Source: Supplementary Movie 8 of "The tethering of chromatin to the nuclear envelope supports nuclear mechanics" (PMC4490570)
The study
The authors use live imaging and optical tweezers to study nuclear mechanics in the fission yeast Schizosaccharomyces pombe, which has no lamins. They compare wild type with strains lacking inner nuclear membrane proteins that help attach chromatin to the nuclear periphery.

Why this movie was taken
It shows one nucleus of a living heh1Δheh2Δima1Δ cell, lacking three such proteins (Heh1, Heh2, Ima1). The nuclear envelope is marked with Cut11-GFP, a nuclear pore membrane protein; cells analysed were in G2. Right: three widefield z-slices about the nuclear centre (grey, GFP), 0.4 µm apart, with the fitted contour in red; the slice numbers shown can change. Left: 3D rendering of the fitted contour, coloured by local fluctuation size, 0 (dark blue) to 200 nm (dark red), relative to the time-averaged radius; how inward and outward changes are coloured is not stated. One stack every 2.5 s, stated as 5 min, though the file has only 86 frames. No clock. Scale bar 1 µm (right).

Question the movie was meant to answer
How does the shape of the nuclear envelope behave over time in a cell lacking all three proteins?

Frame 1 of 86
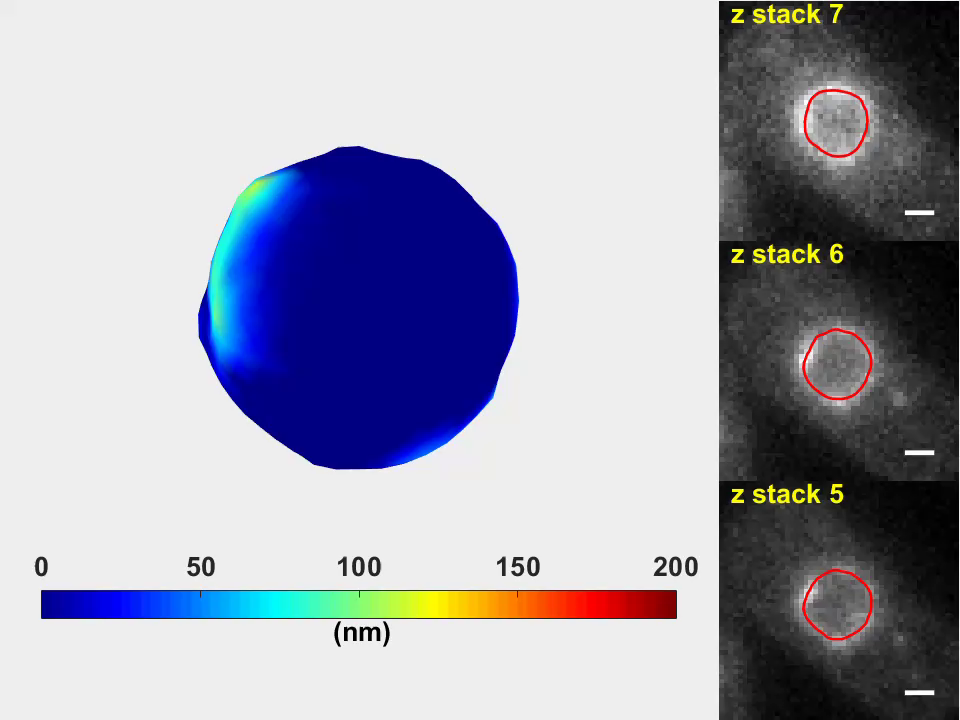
This nucleus belongs to a fission yeast cell, which has no lamina to stiffen its envelope. The double membrane, studded with pores, is instead supported largely by what is bound to it. In other work, Heh1, Heh2 and Ima1 help anchor chromatin to the inner membrane, while cytoplasmic microtubules, coupled to the envelope, push the nucleus as they grow against the cell tips. All three tethering proteins are missing here, so the movie asks whether an envelope with weakened chromatin support holds its shape under such forces.

At this first time point the nucleus is intact and nearly round, about 2.3 µm across, with Cut11-GFP marking a closed rim, as expected for G2. The envelope is already locally deformed: a broad patch on one flank departs from its time-averaged radius by roughly 70–120 nm, and a smaller patch on the far side by about 50 nm. Most of the visible surface reads close to zero, although inward displacements might be clipped to that value. Both patches lie roughly toward the cell ends, where microtubule pushing would probably act, but microtubules are unlabelled and one frame cannot show whether these are transient fluctuations or lasting distortions.

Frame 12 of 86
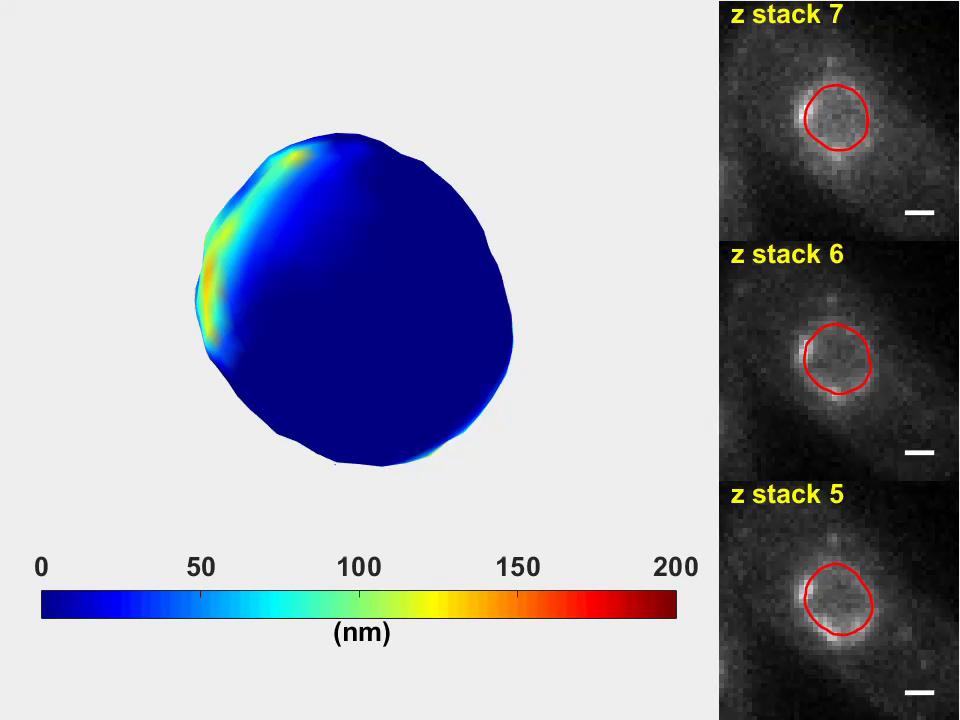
The envelope bulges or dents on the same flank again and again, but the size of the deformation changes within seconds. Over the first 18 s or so this region departs from the reference radius by about 90-135 nm, with a single-time-point peak near 180 nm about 12 s in. It then falls to about 50-65 nm for three time points, and returns to roughly 135 nm in a broader patch within about 5 s. The opposite flank also wavers, with smaller, briefer departures, and the nucleus ends slightly elongated roughly along the cell axis while its Cut11-GFP rim stays closed.

This partly answers the earlier question: the flank is favoured, but it is not held in one shape, because its signal more than halves before it returns. A fixed non-round outline would not do that. Weak chromatin support probably lets the membrane give way under recurring forces, and microtubules acting at stable attachment sites could explain why the same flank is favoured. Contour-fitting error probably adds to the fastest changes, including the brief peak. Neither microtubule action nor an effect of the deletions can be shown from this nucleus alone.

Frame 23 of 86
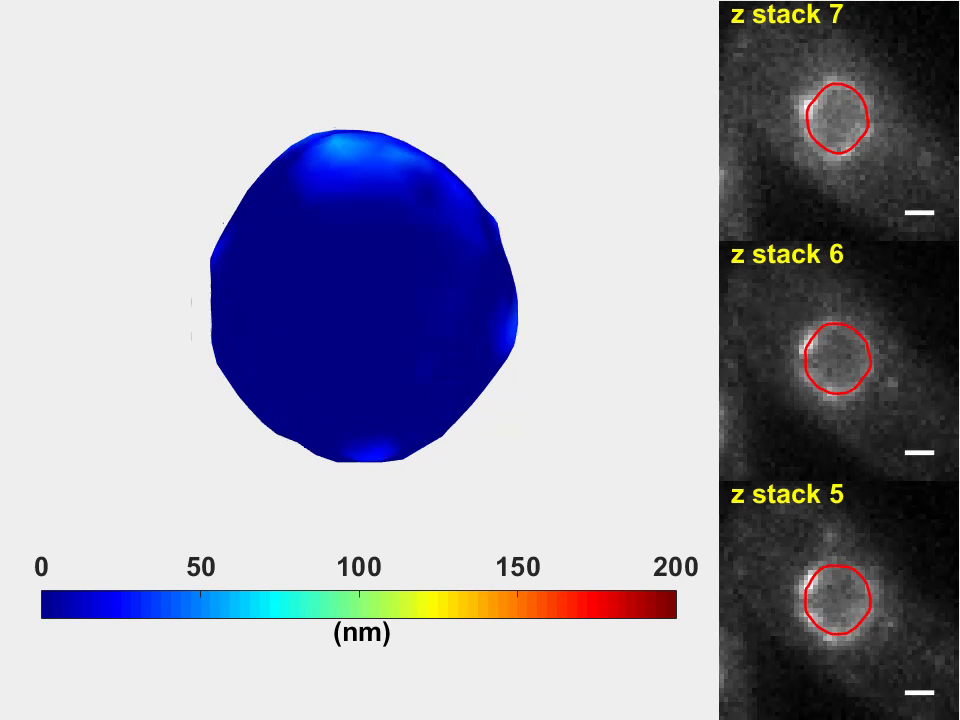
The envelope now relaxes: the bulge on the favoured flank collapses and the nucleus rounds up. That flank first wavers, from about 130 to 65-75 nm and back to roughly 150 nm within 10 s. It then subsides over the next 12 s or so to near zero, and the opposite flank quiets too. Only weak patches of about 50 nm or a little more remain, at new positions.

The flank's outline retreats by about 70-110 nm as its signal fades, and flattened stretches read near zero, so the signal marks outward bulging and inward displacement is shown as zero. The flank therefore bulged for some 40 s with one lapse of about 7 s.

Such reversibility suggests that the envelope, even without the three tethers, is pulled back by membrane tension and remaining chromatin support once a force is released. A shrinking microtubule could release it: wild-type fission yeast microtubules press on the cell tip for about 0.9 min on average before shrinking (PMC4154295), similar to this bulge's duration. Microtubules are unseen here, however, and nuclear rotation moving the bulge out of view remains possible.

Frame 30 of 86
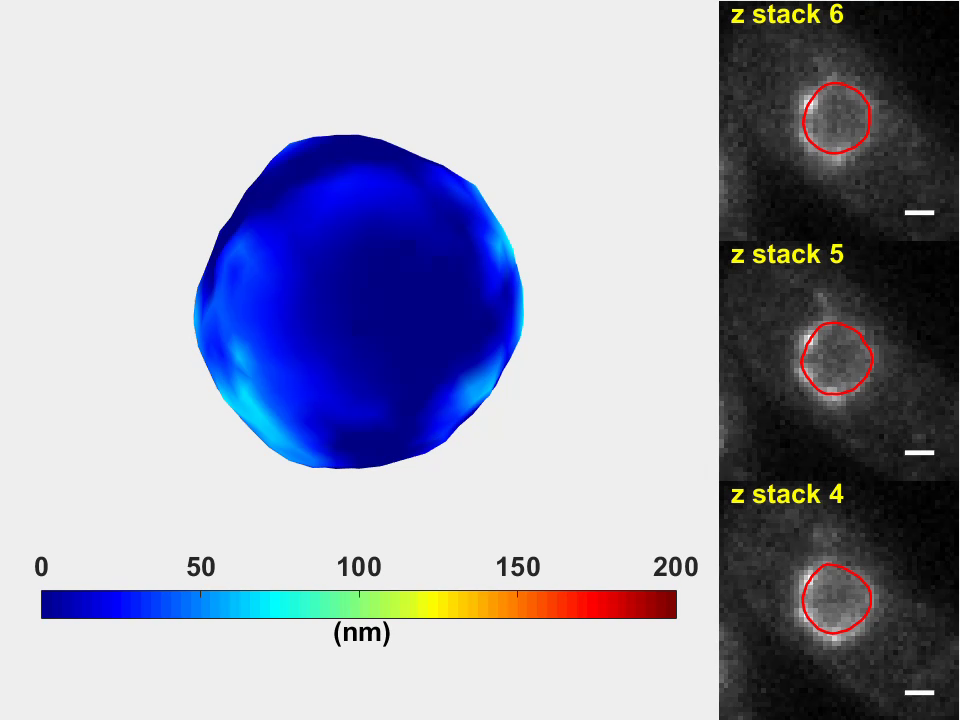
The envelope stays in a quieter state over these 17 s or so: no large bulge returns, and instead small outward swellings come and go at several sites. One side of the nucleus stays raised by about 50-85 nm for most of the interval. A patch roughly across from it appears, fades and reappears within 2.5-5 s, while the nucleus remains nearly round inside a closed Cut11-GFP rim. By the end, weak displacement has spread over more of the surface, but this is a single time point.

These two sites lie more toward the cell's long sides than its tips, so direct microtubule pushing toward the tips explains them less well. A slight squeeze along the cell axis could bulge the sides outward, since nuclear volume changes little over seconds, or chromatin motion and thermal agitation could ripple the loosely supported membrane. Fitting error probably contributes to the fastest flicker. The nucleus also probably moves slightly along the viewing axis: its section at one end of the stack narrows by about 20 nm in radius while the section at the other widens by about 35 nm, and the displayed slices then shift by one level. Part of the weak, widespread rise could come from this.

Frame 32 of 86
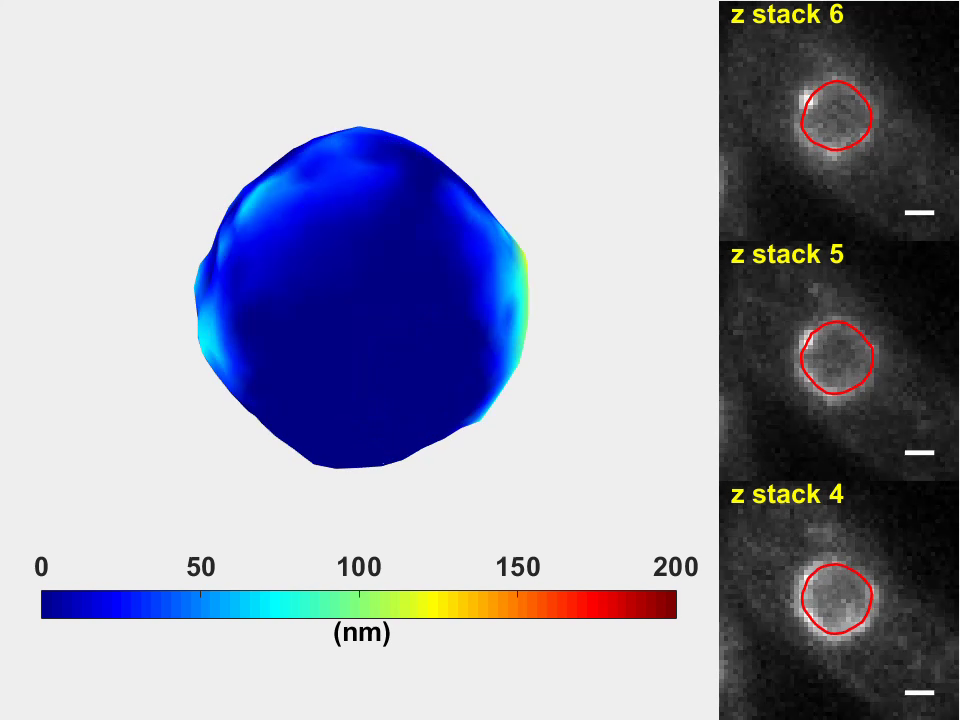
The envelope leaves its quieter state, and larger outward swellings reappear in quick succession on different sides. Within 2.5 s, an arc of envelope facing one cell end and running onto the adjoining long side swells by about 80-105 nm; 2.5 s later most of it has subsided to about 50-70 nm. Meanwhile a broad patch across the nucleus rises from about 60 to 110 nm, and the face between them flattens and reads near zero. The weak, widespread displacement at the last time point therefore did not last.

The membrane probably yields in one place as it is drawn in elsewhere, since nuclear volume should barely change in 5 s. Fission yeast microtubules grow at about 3.5 µm/min in wild type (PMC4154295), or nearly 150 nm in 2.5 s, so pushing could be fast enough, but chromatin motion or thermal agitation could also contribute. These shifts are smaller than a camera pixel, so fitting error along the unevenly labelled Cut11-GFP rim could exaggerate them, and the new patch rests on one time point.

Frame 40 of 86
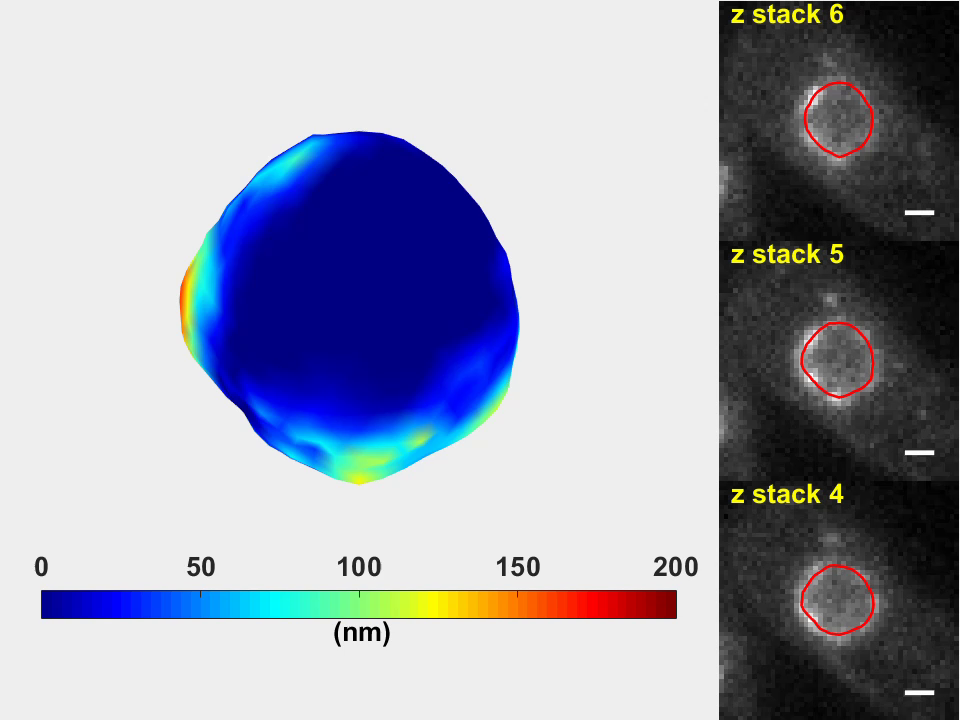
The envelope keeps fluctuating strongly without settling into one shape. The broad swelling last seen at about 110 nm persists, at roughly 120 nm, into the next time point, so it was not a one-off fit; within 5 s more it has gone and the opposite flank bulges to about 160 nm. That bulge collapses to under 50 nm in 2.5 s. Swelling then returns on the first side, shifted toward the nearer cell end, and lasts about 10 s at roughly 90–120 nm. Finally the opposite flank rises again to about 150 nm and a pointed swelling of about 120 nm appears on a third side.

The longer-lived swelling could reflect force along the cell axis, though microtubules remain unseen. The early side-to-side switch occurs with nearly constant nuclear width, so a small whole-nucleus shift or centring error could explain part of it, weakening my suggestion of compensating membrane movements. The final enlarged, angular outline may include fitting error, but the closed Cut11-GFP rim shows no sign of rupture.

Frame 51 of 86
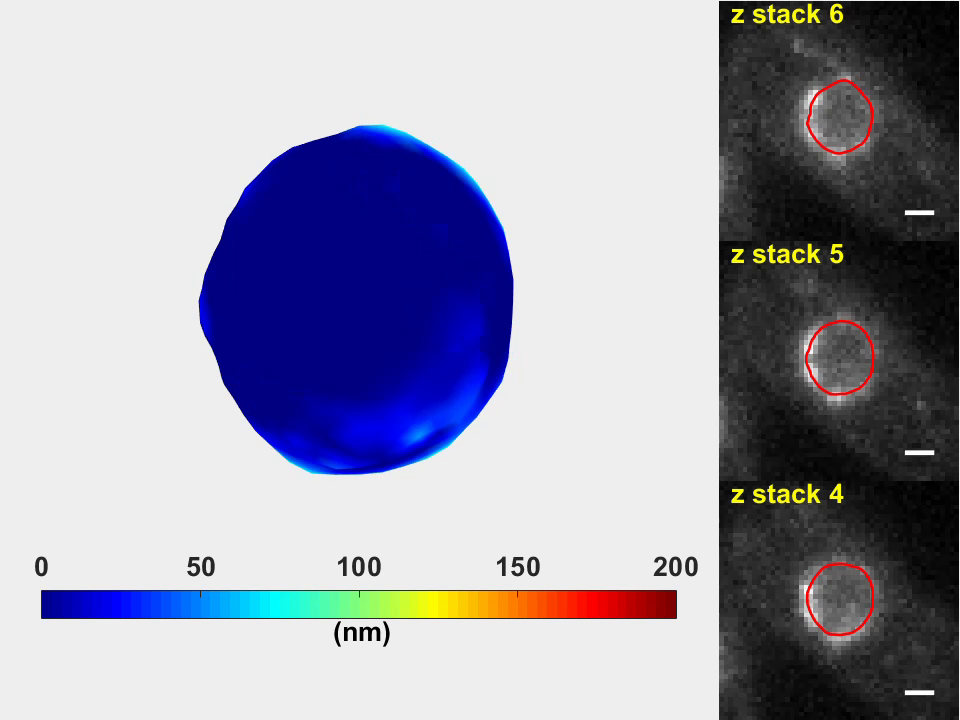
The envelope relaxes unevenly from its strongly deformed state, then swells and subsides on another side of the nucleus. The pointed swelling drops from about 120 nm to near zero within 2.5 s, so it was brief or a fitting error. The flank at about 150 nm falls to about 90 nm in the same step, rebounds to about 140 nm, then drops to about 35 nm. It flickers once more to about 70 nm and sinks to near zero by about 17 s. As it fades, a swelling on a long side of the cell climbs to about 135 nm and declines to roughly 60 nm, over some 17 s. A smaller one beside a cell end reaches about 90 nm just after its peak.

The gradual long-side swelling is more coherent than frame-to-frame fitting noise. The collapsing flank retreats by about 90 nm while the opposite edge moves little, so a whole-nucleus shift cannot explain all of it. From about 15 s onward the nucleus stays elongated obliquely to the cell axis, its length 10-13% above its width, a slower change than the flicker. Force along the cell axis poorly explains an oblique shape directly; chromatin motion or indirect squeezing may contribute. Repeated recovery inside a closed Cut11-GFP rim suggests that membrane tension and remaining chromatin support still restore local bulges without the three proteins.

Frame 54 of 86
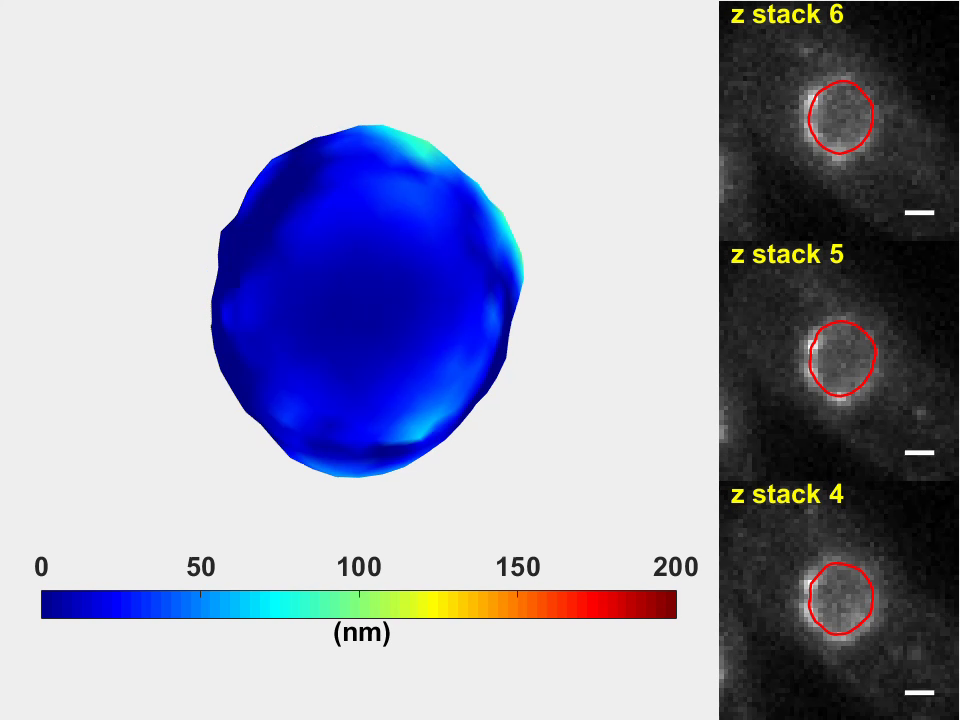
The envelope stays restless over these 7.5 s, but no single swelling persists, unlike the slower rise and fall just before. A region between one cell end and a long side swells to about 110 nm, then subsides within 2.5 s as a region across the nucleus reaches about 130 nm. This too drops to about 50-65 nm by the next time point, while the long side that had just relaxed rises again to about 90 nm in an uneven arc.

During the second swelling the nucleus narrows by about 175 nm and lengthens by about 60 nm, exaggerating its oblique elongation to the strongest so far, with its length nearly 20% above its width. Most of the narrowing is reversed at the next time point. A brief squeeze at near-constant volume could contribute, although fitting error could exaggerate one step. Both opposite ends of the long axis also shift the same way, so slight nuclear movement or centring error probably explains part of that switch. Each peak occupies one time point, leaving thermal agitation, chromatin motion and fitting error hard to separate. The weak final rise across the facing surface needs confirmation. The Cut11-GFP rim remains closed.

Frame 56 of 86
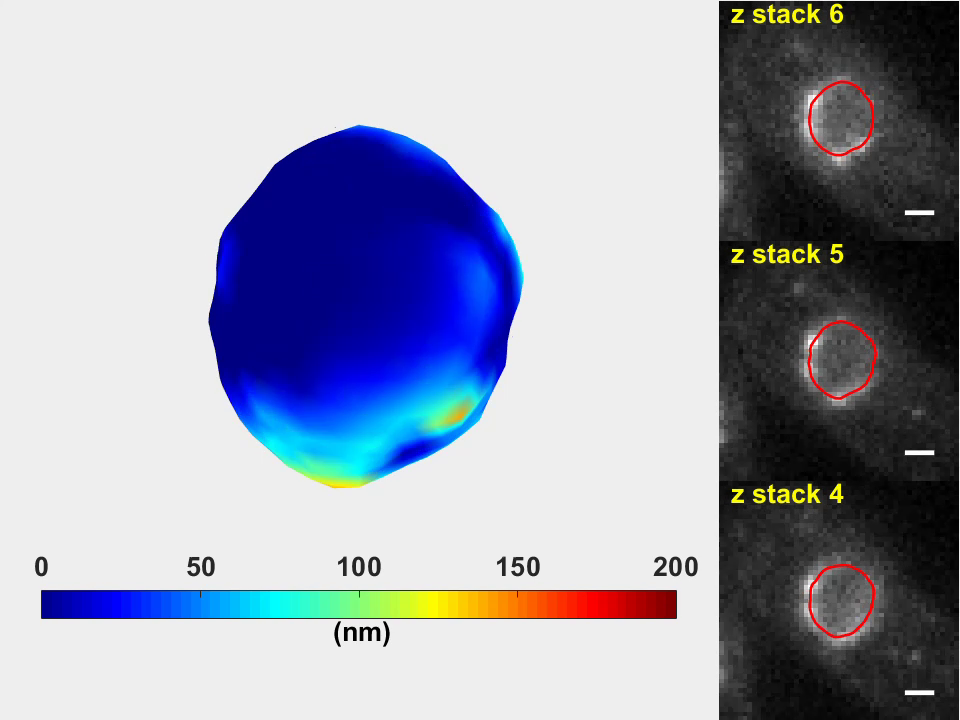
The envelope builds one swelling in the same place over all three time points, a more directional change than the single-point flickers just before. The region facing one cell end rises from about 65 to 115 and then 145 nm within 5 s. In the second step a neighbouring region toward a long side also swells to about 130 nm, while a narrow strip between them stays near zero. The weak rise across the facing surface vanished within 2.5 s, so it was not sustained.

The swollen side extends by roughly 80 nm while the opposite edge barely moves, arguing against a simple whole-nucleus shift. The speed and location fit force along the cell axis, perhaps from a microtubule bundle pushing against the far cell tip, but microtubules are unseen. Two summits fit a single push poorly; uneven chromatin support, chromatin motion or fitting error could divide the bulge. The Cut11-GFP rim remains closed.

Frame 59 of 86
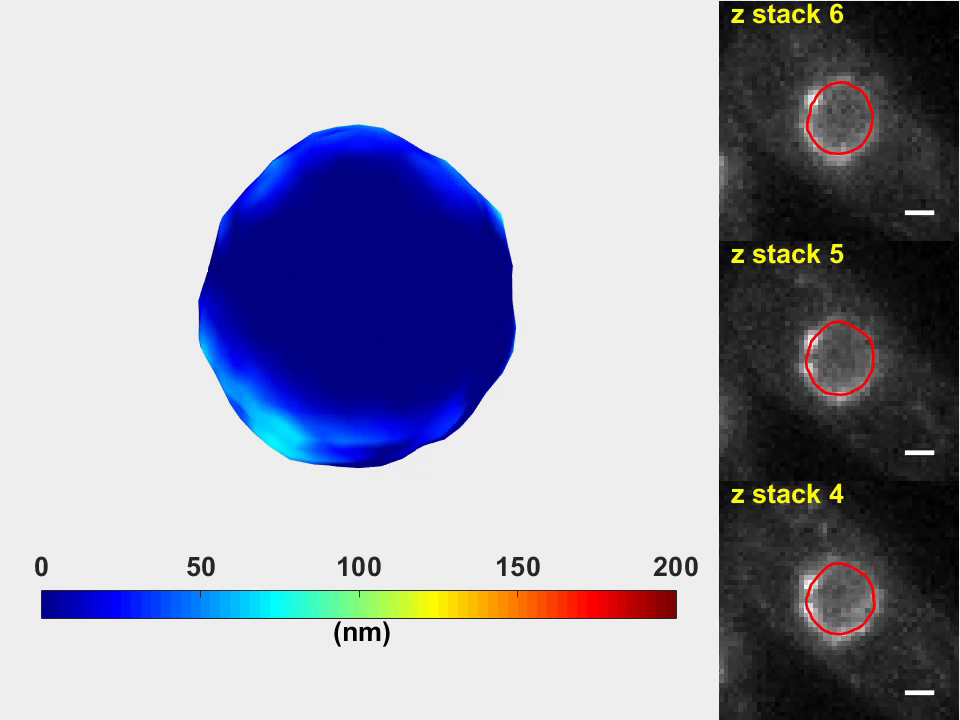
The envelope gives up its large swelling in stages. At first the two summits persist at about 125 nm facing the cell end and 140 nm toward the long side, and the near-zero strip between them fills in. The earlier split was therefore brief and possibly a fitting error, which weakens my argument against a single push. Within the next 2.5 s the summits fall to about 50 and 75 nm. The cell-end summit then almost vanishes, leaving about 70 nm along the long side and weak swelling of up to 50 nm at the opposite margins.

The swollen side retreats by roughly 145 nm with little net movement of the opposite edge, so the nucleus becomes rounder rather than simply shifting. The seconds-long build-up and quick fall would fit a microtubule bundle pushing and then shrinking or slipping, though chromatin motion remains possible. Membrane tension and remaining chromatin support probably drive the recoil. The Cut11-GFP rim stays closed.

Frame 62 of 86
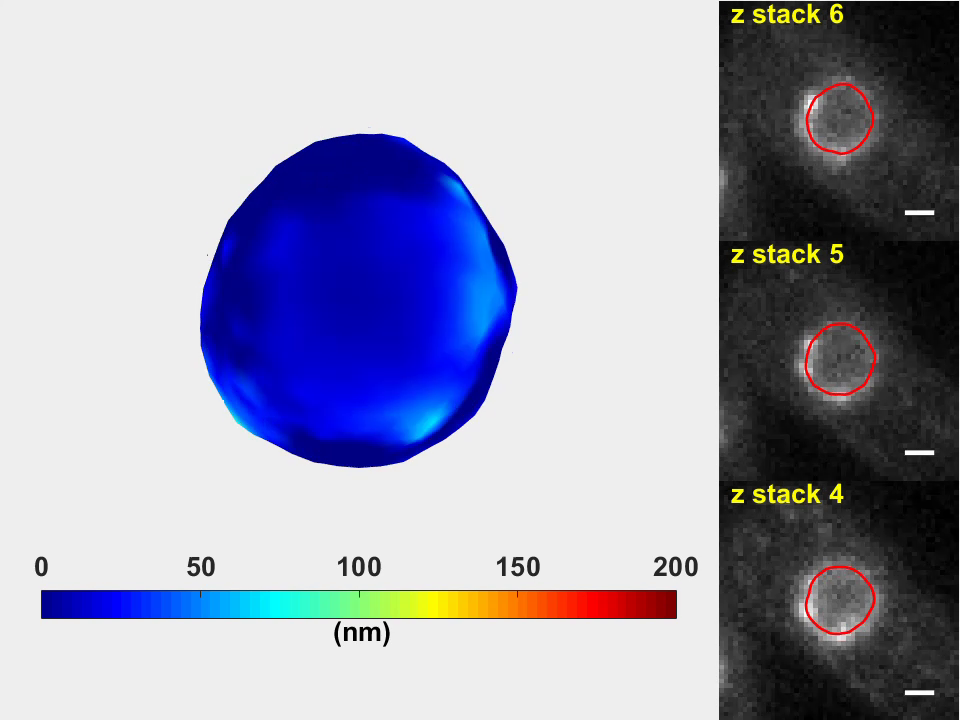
The envelope's relaxation is briefly interrupted: the flank that had just recoiled swells once more, then subsides into one of the quieter states seen so far. Within 2.5 s, the long side rises from about 70 to 90 nm and the adjoining margin toward the cell end reaches about 100 nm. Both drop to roughly 50-70 nm by the next time point, and the nucleus ends smoother, with only small patches of about 50-65 nm at scattered sites.

The previous recoil was therefore not the end of this bulging episode. A renewed microtubule push or chromatin motion could re-inflate a flank that has not fully settled, but the rebound occupies one time point. The swollen margin advances by roughly 110 nm while the opposite edge moves the same way by about 40 nm, so slight nuclear movement or centring error probably contributes. The final faint rise across the facing surface, below 25 nm, is too weak to interpret. The Cut11-GFP rim remains closed, so the envelope again recovers without visible rupture.

